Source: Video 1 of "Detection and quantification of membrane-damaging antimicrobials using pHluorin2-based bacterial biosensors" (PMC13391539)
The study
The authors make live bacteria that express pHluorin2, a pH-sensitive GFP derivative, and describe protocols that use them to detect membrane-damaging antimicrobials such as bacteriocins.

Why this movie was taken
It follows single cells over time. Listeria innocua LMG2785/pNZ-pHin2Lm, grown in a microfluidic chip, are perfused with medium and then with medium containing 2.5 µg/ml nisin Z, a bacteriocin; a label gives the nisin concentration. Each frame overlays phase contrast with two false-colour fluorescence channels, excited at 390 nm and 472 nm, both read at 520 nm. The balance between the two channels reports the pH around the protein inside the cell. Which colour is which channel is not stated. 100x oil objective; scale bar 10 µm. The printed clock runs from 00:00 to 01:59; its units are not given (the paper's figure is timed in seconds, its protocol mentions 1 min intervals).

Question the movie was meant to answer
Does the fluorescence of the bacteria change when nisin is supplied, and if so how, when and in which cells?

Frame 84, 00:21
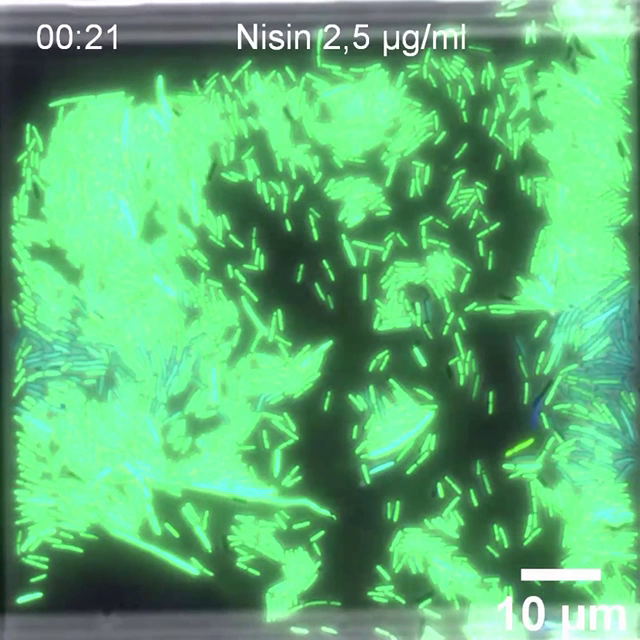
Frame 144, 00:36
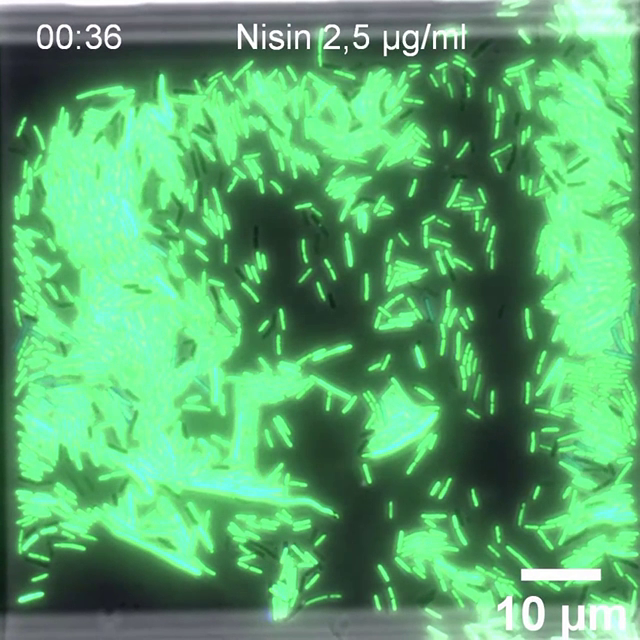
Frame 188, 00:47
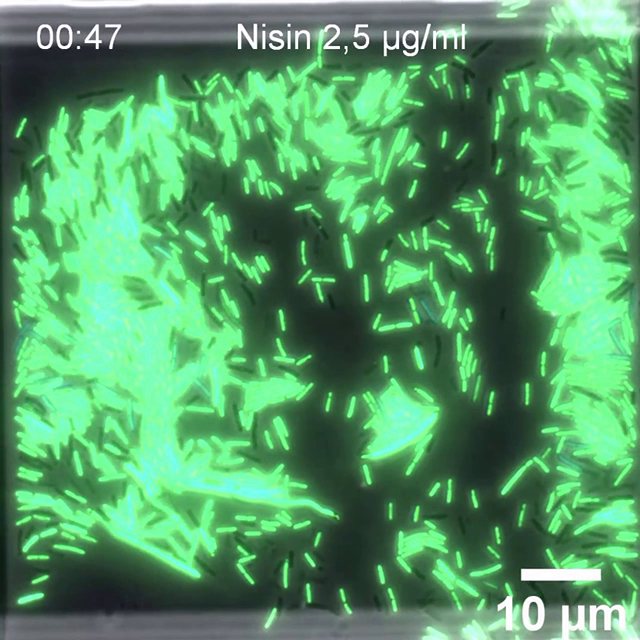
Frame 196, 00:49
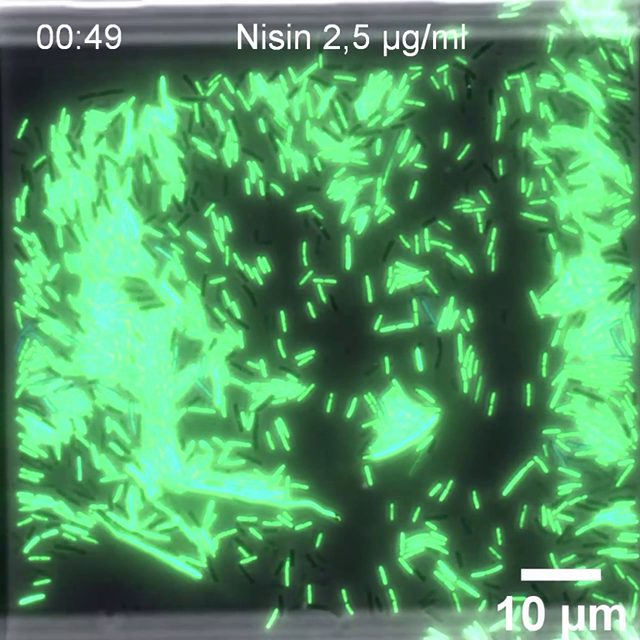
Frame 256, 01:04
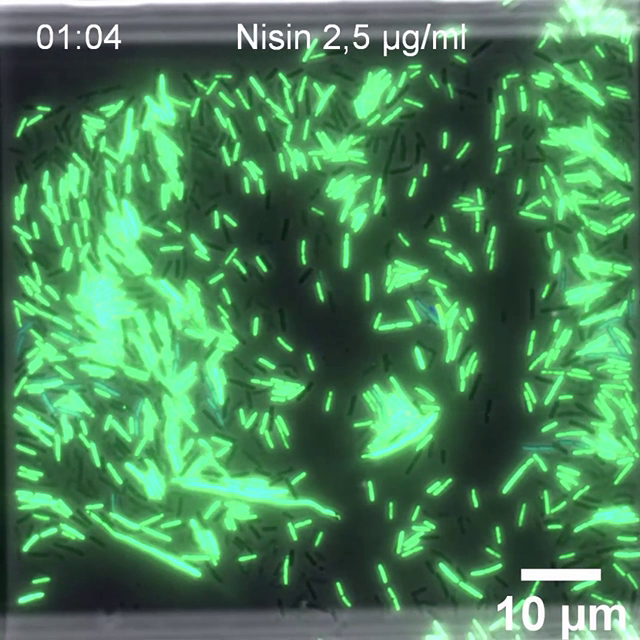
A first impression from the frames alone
Cells that never visibly switch lie mostly in the band the acidification front reached last. Seen: the last baseline pockets at 00:17-00:21 lie at mid-depth in both side margins. The near-baseline rods at 01:59 occupy much the same band, including the fan, whereas packed rods near the open edges show few or none. They remain over 90 clock steps after nisin appears, with gaps all around them. Known: nisin needs lipid II. Inference: simple delay fits poorly. Deep cells may have entered a less susceptible state before treatment (slow growth, less accessible lipid II, altered envelope), adapted during their late or graded exposure, or been lastingly spared because dead neighbours bind nisin. Much of the centre washed away, so unequal cell loss could shape the pattern. Masking by bright neighbours hides when each cell became visible, so recovery is not strictly excluded for untracked rods.

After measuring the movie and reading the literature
Bacteria reached last by nisin survive, some grow
When nisin seeps from both open edges into one packed sheet of Listeria, all 8 groups of cells that still have a near-normal signal at the end lie in the middle band that the nisin effect reached late, and in at least 3 of the 8 the cells visibly lengthen or divide while the movie is still labelled with nisin.

The tests that would settle the cause are missing: nisin was not imaged, there is one chamber, and neither a second pulse nor a sparse control exists. What follows is firm on position, narrower on growth and open on mechanism.

Nisin damages the membrane, the cell's pH falls and the rods turn bright green. The change enters from both open edges and the two fronts meet at mid-depth 10-14 clock steps later. The first reader said that the rods still near baseline at the end lie in that band. They do: 8 of 8 groups lie where the front came at t>=14, against 34% of 505 dead rods and 42% of 84 bright ones. The cut-off was chosen afterwards, so a rank test is the fairer figure: p=0.0006, or 0.0016 with 6 groups. Medians give 0.010-0.020 and means only 0.05. Four of 8 groups are not at the latest part of the band. Dead rods cover all depths, so washing-out does not explain the pattern.

The first reader did not note that some of these cells grow. In one group a founder is seen unswitched from t=14 while neighbours switch, and divides at about t=60. In a second, one rod becomes two. In a third, a fork lengthens from 26.6 to 37.1 px over 39 steps, while the one usable switched rod does not lengthen. In the other 5 of 8, unmasking and growth cannot be told apart. So lasting dormancy is excluded for 3 groups only. The growth also suggests that clock steps are minutes, as the protocol's 1 min interval implies, and not the seconds printed on Figure 4; the authors should be asked.

The likeliest cause is dose: cells near the openings soak up nisin and the meeting zone gets less, later or more gradually. This is inference, at about 50%. Being late is clearly not enough, since at least 205 dark or green objects in the same late zone did not stay near baseline. A deep-cell state before treatment is untested, because my pre-nisin growth measurement failed its control. Adaptation stays open. Recovery is excluded for one founder only.

The paper does not report this in the passages read, Figure 4 or the supplement. Fante 2024, same strain, found rare persistent or recovering scattered cells; Snoussi 2018 found dying E. coli soaking up peptide and sparing growers. What remains new is the place, a meeting-front refuge in a Gram-positive sheet, and growth there in 3 of 8 groups.

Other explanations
1. Pre-existing deep physiological state (slow growth, less lipid II). For: packed centres can be nutrient-limited, and the right mid-margin is dimmer at t=0. Against: growth in 3 of 8 groups afterwards, which does not exclude slow growth beforehand. The attempt to measure pre-nisin growth by depth failed its wall control and a second attempt did not run, so it is untested. About 20%.

2. Adaptation during late or graded exposure. For: time, and continued sparing. Against: one founder (1 of 8) never visibly switched while neighbours did, but silent adaptation would look the same. About 18%.

3. Switch and recovery, known in this strain. Excluded only for the 1 tracked founder; 7 of 8 groups are hidden by glare at the critical time. About 7%.

4. Stable genetic resistance: several groups, all in one band, fit poorly. About 2%.

5. Masking, unequal loss or overlay scaling. Ghosts and green cells lie at all depths; no counted near-baseline group lies outside the band. About 3%.

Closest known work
Nearest in system: PMC11199691 (Fante 2024; passages opened). Same strain, sensor and lab, 80 x 90 um chambers. Subpopulations, a few live-signal cells even at 5 ug/ml, and rare cells at 2.5 ug/ml that partly regain pH. Scattered cells; no position effect or growth of never-switched cells in the passages read.

Nearest in principle: PMC6298785 (Snoussi 2018; passages opened). Dying E. coli absorb LL37 and a growing subpopulation is spared, below the MIC and in dilute culture; no front or spatial band.

PMC12467774 (review; passages opened): dead-cell sequestration, inoculum effect and regrowth as general principles.

Left as new: the spatial placement of 8 of 8 survivor groups where two nisin fronts meet in a Gram-positive sheet under perfusion, and visible growth in 3 of them. Abstract openings only: PMC11379400, PMC7831100.

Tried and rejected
A first colour threshold missed most near-baseline rods. Near-baseline area over time was rejected as a growth measure: glare dominates before about t=98; from t=98 to 116 it rises 3,994 to 4,461 px, but unmasking adds to that. Pre-nisin growth by depth: the wall control moved by pixels and the repeat stopped on a software error, so my earlier statement that the deep sheet was stretching is withdrawn. Length controls failed for 4 of 5 green rods and for dark rods. Mean-switch-time test borderline. Growth not established in 5 of 8 groups. Unequal cell loss rejected with ghost rods. The fork's blue/green ratio drifted 0.80 to 0.91 over t=80-116, with blue and green signal falling, in a compressed overlay; not interpreted.

